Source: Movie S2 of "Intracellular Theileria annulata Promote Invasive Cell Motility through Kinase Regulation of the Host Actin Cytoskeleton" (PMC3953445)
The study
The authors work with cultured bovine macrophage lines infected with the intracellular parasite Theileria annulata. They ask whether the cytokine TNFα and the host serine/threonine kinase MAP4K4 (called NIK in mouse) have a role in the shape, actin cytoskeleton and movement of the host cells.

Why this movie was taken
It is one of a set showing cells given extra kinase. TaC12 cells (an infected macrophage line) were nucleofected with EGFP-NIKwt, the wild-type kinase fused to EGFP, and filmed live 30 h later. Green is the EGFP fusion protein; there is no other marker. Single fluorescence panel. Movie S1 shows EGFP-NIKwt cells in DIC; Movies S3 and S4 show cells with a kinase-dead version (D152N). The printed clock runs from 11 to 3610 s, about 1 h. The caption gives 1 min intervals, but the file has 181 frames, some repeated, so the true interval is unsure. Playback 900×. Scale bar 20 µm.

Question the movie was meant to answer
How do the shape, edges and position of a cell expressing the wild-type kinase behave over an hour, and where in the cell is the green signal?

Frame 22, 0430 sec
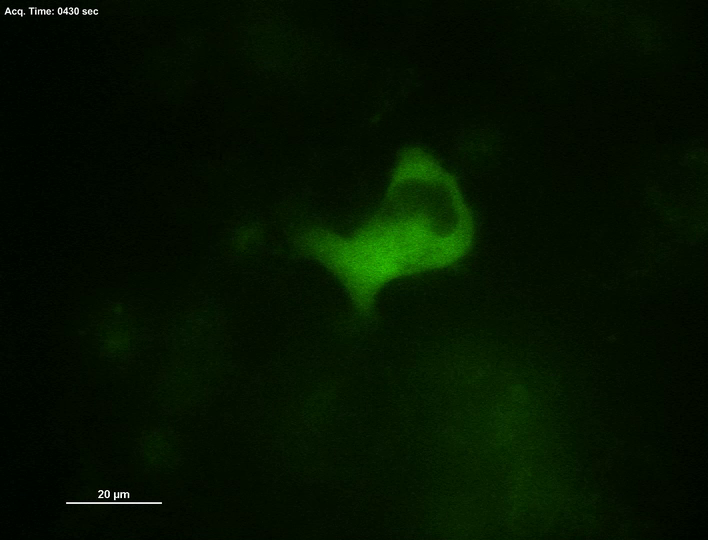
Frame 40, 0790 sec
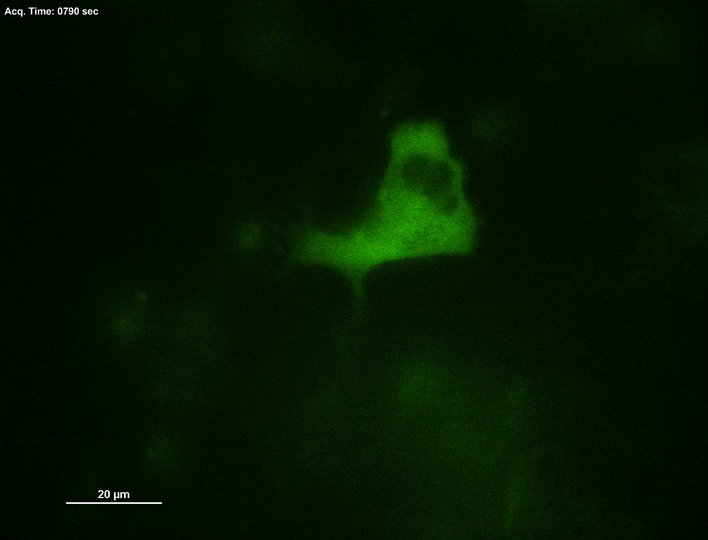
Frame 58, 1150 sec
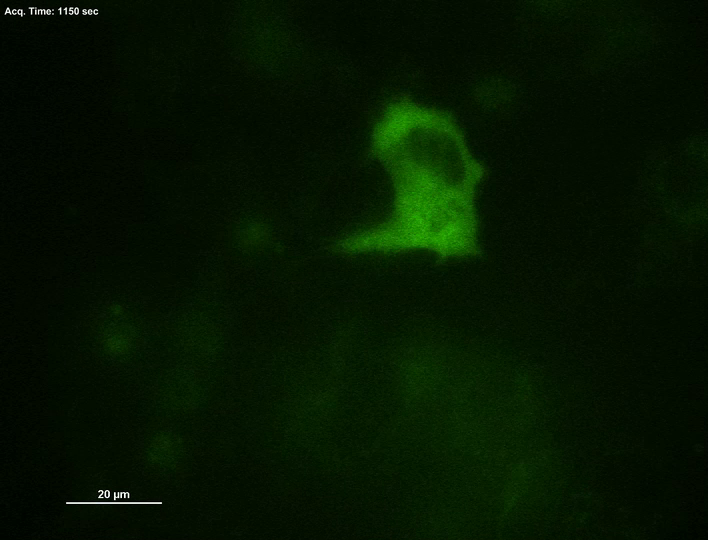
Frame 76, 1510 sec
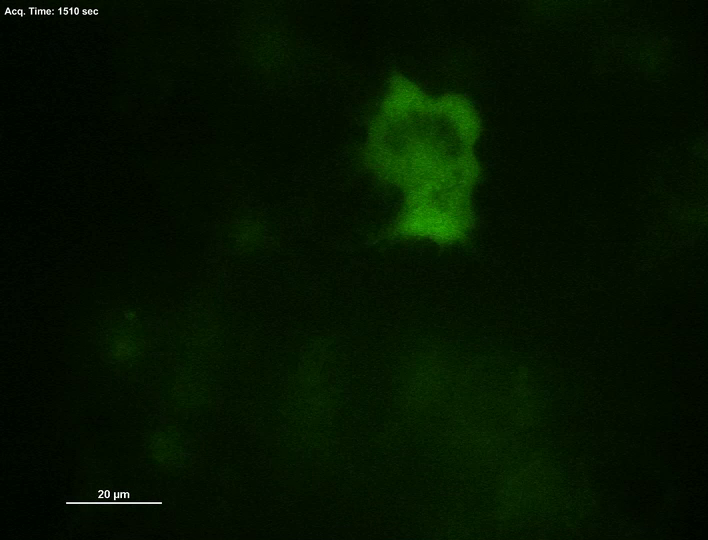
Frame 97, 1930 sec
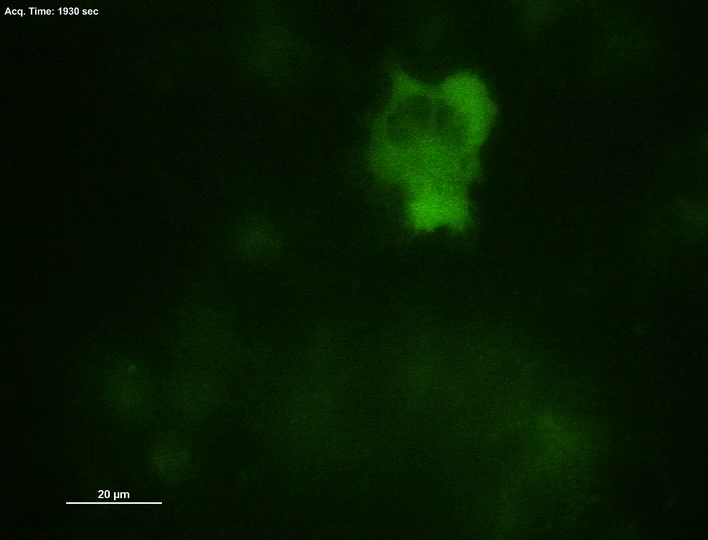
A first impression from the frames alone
Extensions lose cytoplasm first and let go at the tip later, at several sites in turn. Frames: the first process thins by frames 16-21 with its tip nearly in place, and is gone by frame 22. The tapering extension narrows from a cone to a thread (frames 31-42) before it disappears. The side process frays (frames 57-58) before it withdraws. The last tail shrinks to a stalk (frames 160-170) before the rear compacts. Inference: contraction drains each extension quickly, and tip adhesion release is the slow step, so release looks local rather than triggered cell-wide. Established elsewhere: MAP4K4 promotes focal adhesion disassembly in other cells, so the hold time at each tip is a more specific readout of the kinase than cell shape or speed. This single cell cannot show that the kinase affects it.

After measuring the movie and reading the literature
Retracting cell arms empty into anchored threads
In one infected macrophage, two of four retracting arms clearly lost their fluorescent cytoplasm before a thin attached thread let go, which is how ordinary retraction fibres form and is not shown to depend on the kinase.

The tests that would tie this behaviour to the kinase cannot be run here: there is no EGFP-only cell, no adhesion or membrane marker, and the D152N cell makes no comparable retraction. The proposal that tip release is the slow step was testable in two events and came out against.

When a crawling cell pulls in an arm, its cytoplasm can leave before its anchored membrane lets go. That order is clear in two of four measured events, in one cell. It is ordinary retraction-fibre behaviour.

The green movie alone could not settle it, because an emptied thread may be too dim to see. Movie S1 is DIC of the same field and clock, sampled once a minute.

In the first process, integrated EGFP falls from 13285 at minute 2 to 1503 at minute 6, and the green tip recedes from 57 to 10 px. DIC contrast near the tip also drops early, but images show a faint thread to the old tip at minutes 5-6, gone by minute 7. The lower cone narrows from 30 to 11 px between minutes 10 and 13; its thread breaks between minutes 17 and 18. From half-loss, the delays are about 2-3 and 5 minutes. But emptying took about 4 and 7 minutes, and the nearly empty threads lasted no more than about 2 more. 'Fast drain, slow release' therefore fails.

The other two events are weaker. The side process narrows, then shortens while emptying, and leaves fibres. The tail's green edge retreats steadily as the whole body moves, with a fan of fibres left until the last minutes. The front point was not measured.

Local release is also unproven. The cone ends at a neighbouring cell, so its release may be from a cell contact, and the side process starts to withdraw about when the cone's thread breaks.

Focus and bleaching are poor explanations, since DIC shows the thinning and total signal does not fall in step. One other cell edge in S1 is also drawn to a thread, though its EGFP was not measured.

In what I read, the paper uses these movies only to say that wild-type kinase promotes motility. Anchored retraction fibres are well known, and in carcinoma cells MAP4K4 is already placed at them and linked to adhesion disassembly. What remains new is rough timing of two events in one cell.

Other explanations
1. Focus change or bleaching mimics draining (about 5%). Against: DIC shows real thinning and total signal does not fall in step; focus may still alter amplitudes.
2. Tips shorten together with draining (about 10% as a full account). For: EGFP tips of P1 and P4, P3's withdrawal, and the early fall in P1 DIC contrast. Against: faint DIC threads at the old P1 tip and across the P2 gap.
3. Release from a cell contact, not substrate: about 60% for P2, whose end meets a neighbour; possible for P3; unlikely for P1 and most P4 fibres.
4. Linked rather than independent local release: P3 begins clear withdrawal at min 17-18, as P2's thread breaks. One coincidence in one pair; about 50%.
5. Wild-type MAP4K4 sets the hold time: about 5% on these data, untested; no D152N event and no EGFP-only cell.

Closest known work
Nearest opened: PMC10300198 (passages). In A431 carcinoma cells MAP4K4 regulates retraction and disassembly of focal adhesions and adherens junctions; eGFP-MAP4K4 sits at retraction fibres and the cell rear; inhibition reduces number and length of retraction fibres. Same kinase and structure; different cells; no drain-to-release delay in passages read. PMC7617726 (passages): retraction fibres are anchored thin membrane tubes made during migration and can break; same structure. PMC3782453 (passages): Theileria-infected macrophages in matrigel with ERM and GFP-MAP4K4 signal at the trailing end; same system, 3D. PMC5354600 (passage): commentary, no retraction order. PMC5674152 (abstract opening only): fibres eventually break. Left as new: only rough timings of two events in one infected macrophage.

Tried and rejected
EGFP edge as the tip: rejected, because it recedes as the process empties. FWHM of P1: near blur (12 to 8 px), so amplitude and integral were used. P4 fixed-box loss as drain time: rejected, dominated by whole-cell movement. Automatic DIC tip for P4: noisy, so read with the images. 'Tip release is the slow step': came out against, since emptying took longer than the hold of the near-empty thread in P1 and P2. D152N delay: no matching event. EGFP of the neighbouring cells in S1: not measured.

